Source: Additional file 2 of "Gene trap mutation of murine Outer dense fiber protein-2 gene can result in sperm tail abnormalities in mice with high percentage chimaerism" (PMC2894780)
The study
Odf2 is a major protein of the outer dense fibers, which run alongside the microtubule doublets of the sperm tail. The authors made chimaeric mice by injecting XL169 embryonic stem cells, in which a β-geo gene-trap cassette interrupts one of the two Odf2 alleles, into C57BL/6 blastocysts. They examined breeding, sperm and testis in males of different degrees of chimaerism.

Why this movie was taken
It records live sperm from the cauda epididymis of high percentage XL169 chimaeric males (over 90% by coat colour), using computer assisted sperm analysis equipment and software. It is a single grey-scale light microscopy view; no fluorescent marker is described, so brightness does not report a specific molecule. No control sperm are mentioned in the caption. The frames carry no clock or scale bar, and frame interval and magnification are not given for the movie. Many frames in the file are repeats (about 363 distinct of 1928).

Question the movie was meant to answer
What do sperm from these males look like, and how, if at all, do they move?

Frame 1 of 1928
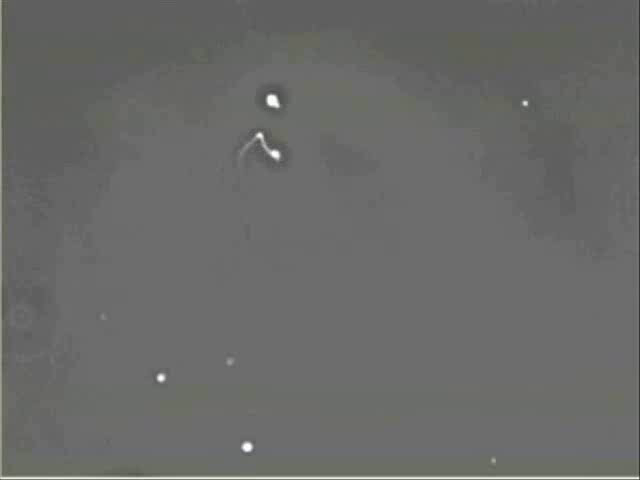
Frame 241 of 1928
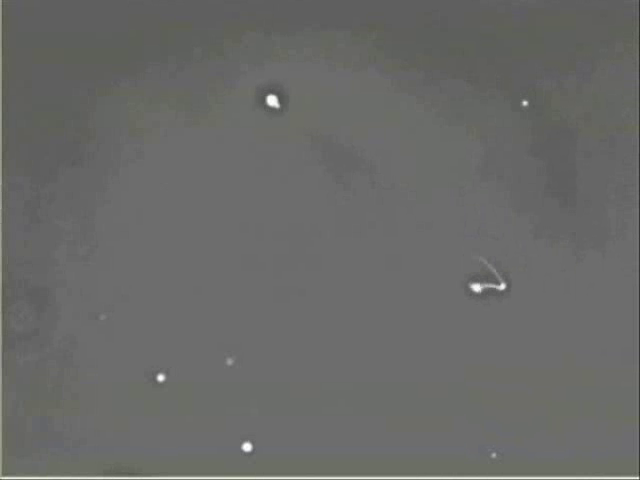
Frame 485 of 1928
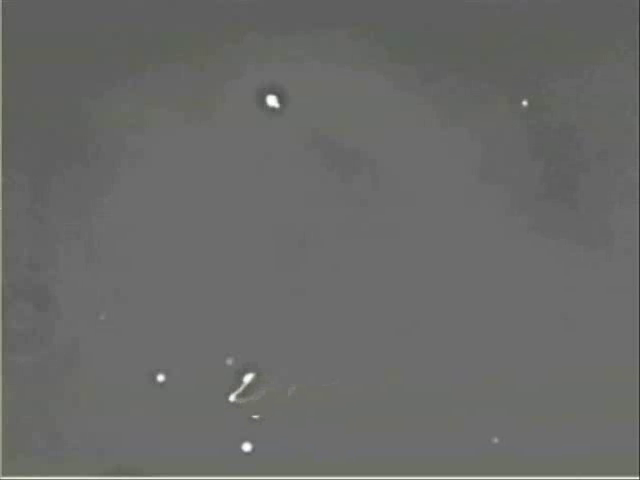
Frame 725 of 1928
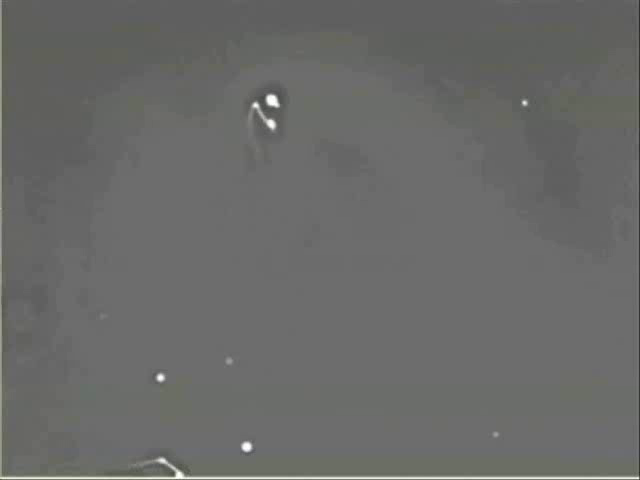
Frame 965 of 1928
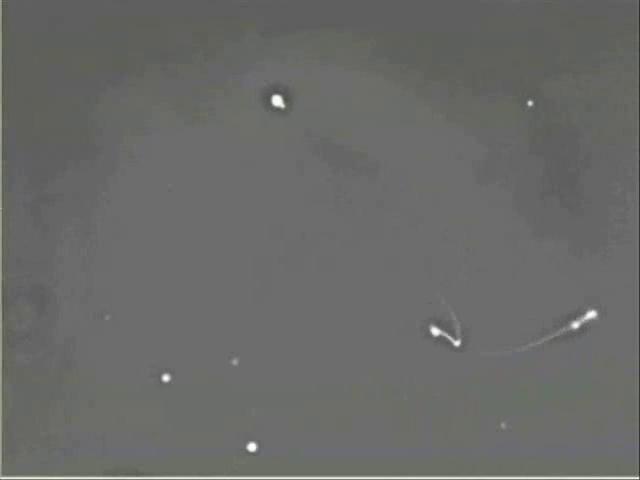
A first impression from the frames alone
The kinked sperm's orbit keeps a similar size, but its centre migrates in one direction. The frames show three successive passes that do not overlie each other. At the matching place near the compact body, the kink passes below it (about 1-55), level with it (about 725-767), then clearly above it (about 1533-1588). The far lateral extreme moves inward by roughly one head-to-kink length, then about one and a half more (about 241, 876-931, 1698-1752). The bottom of the path also rises on each lap (about 438, 1089, 1893). The top-to-bottom span stays similar, so the circle is translating rather than clearly tightening. The notes describe repeated circling but not this drift. It is inferred that the cell follows a trochoid-like path, from slow flow, a slow modulation of beat asymmetry, or weak directional steering. Established theory allows such slow modulation to convert circling into net migration. Part of the second circuit is out of view, so the cell's identity there is probable, not certain.

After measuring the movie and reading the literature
Kinked sperm's swimming circle shifts sideways between laps
One mouse sperm with a folded tail swims in circles of nearly constant size that shift left and upward from lap to lap; slow liquid flow could explain much of the upward part, and the cause of the leftward part cannot be told from this one recording.

One sperm with a sharply folded midpiece circles clockwise on screen for most of this recording, and its successive laps do not overlie. I registered the movie to attached particles, whose spacing is constant, which removes a large stage pan and a later vertical shift, and left out codec ghost frames.

The cause cannot be settled here: there is one circling cell, two lap-to-lap shifts, one free tracer and no control movie. The shift itself is confirmed. Fitted centres move from (59, 167) to (41, 154) to (-8, 112) px while radius stays 147-156 px; the right, bottom and top extremes agree in 6 of 6 steps. A drifting circle fits better than a fixed one (rms 8.6 against 25.7 px), and simulated fixed circles never gave such drift. Laps 1 and 2, followed without leaving view, already show it, in smaller amount. Lap 3 follows an off-screen interval; shape, radius and handedness make it probably the same cell, but it re-entered later and higher than extrapolated.

The proposed causes are only partly supported. One free mote rises at 30 px per 1000 frames, in 14 of 15 steps, close to the orbit's upward rate of 37, so slow flow may explain much of that part. The mote does not move left, the orbit does at 43. The orbit's shift also grows in the second interval at 3 of 3 extremes while the mote's rate stays similar, which speaks against flow alone unless flow differs at the sperm's depth.

Is the rest noise or modulation? Heading noise measured along the path makes a residual shift this large uncommon, roughly 5-15%, but that estimate is smoothed and skips the off-screen part. Turning rate varies between stretches, which would fit slow modulation, but over unequal arcs. My earlier impression that drift stopped in lap 3 failed a check: it reverses with the assumed radius. A second sperm passes nearby around frame 937 without visible contact. I favour flow plus ordinary wandering at only about 45%.

The source paper says only that bent sperm have abnormal motility; Figures 4 and 9 show the fold, not paths. Diffusive circular paths with moving centres are published for bull sperm (PMC8387022; PMC13187331), and slow beat modulation giving net drift is existing theory (PMC5680276). What is left is one example in a kinked mouse sperm. Interest is low.

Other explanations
1) Bulk flow alone, about 15%. For: the mote moves the same way vertically. Against: the mote does not move left, and its rate stays at 22-37 px per 1000 frames while the orbit shift grows at 3 of 3 extremes. Different flow at the sperm's depth is not excluded. 2) Slow modulation of beat asymmetry or directed steering, about 18%. For: 2 of 2 shifts same direction; measured noise is rather small for the size of the shift; mean turning rate differs between stretches (0.0086, 0.0105, 0.0087 rad per frame). Against: no cue known, beat not resolved, the turning differences cover unequal arcs, two shifts cannot show direction. 3) Disturbance by the second sperm or the pan, about 12%. For: the other cell passes, its bright part 46 px away at frame 937, and its faint tail appears nearer by eye at 965-969. Against: no contact seen; the right edge was already 21 px inside lap 1 before this. 4) Lap 3 is a different cell, about 9%: late, high re-entry, against matching shape, radius and handedness. Laps 1-2 would still drift. 5) Registration or codec artefact, about 1%: excluded by attached bodies.

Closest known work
Nearest: PMC8387022 (opened), non-rolling bull sperm swim '2D diffusive circular paths' with random fluctuations of the circular path's centre. Same: circling with a moving centre. Differs: bull sperm, rolling suppressed by the medium, no kink. Left as new: one instance in a kinked mouse sperm. Others opened: PMC13187331, circling bull sperm diffuse at long times, modelled as noisy circle swimmers. PMC4354980, non-rolling mouse sperm circle according to beat asymmetry; centre drift not measured in the passages read. PMC5680276, constant harmonic phase gives a circle with no net drift, phase change in time gives drift; human sperm and theory. PMC9502204, absence of rolling gives circular mouse paths. PMC3628882, circular sea urchin paths compared with mouse. PMC6776547, Odf2+/- mice: decapitated sperm with poor forward motility; cites the source paper's bent flagella; no circling in passages read.

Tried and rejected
Withdrawn: 'drift stops in lap 3', because it depends on the assumed radius; lap 1 halves are equally radius-sensitive. The same fixed-radius windows had suggested that most shift fell between frames 720 and 1480; this too is not relied on. Withdrawn: my guess of about 0.4 rad heading jitter per lap; the measured noise is lower. Withdrawn: a flattened path just after the encounter (by eye only). First trackers locked onto the image edge or jumped to the second sperm; lap 3 uses a track guided by eye. Full constant-rate trochoid fits badly (rms 39 px). First size measure (12 px) was fragmented and discarded. The automatic gap measure misses the faint tail at 965-969.

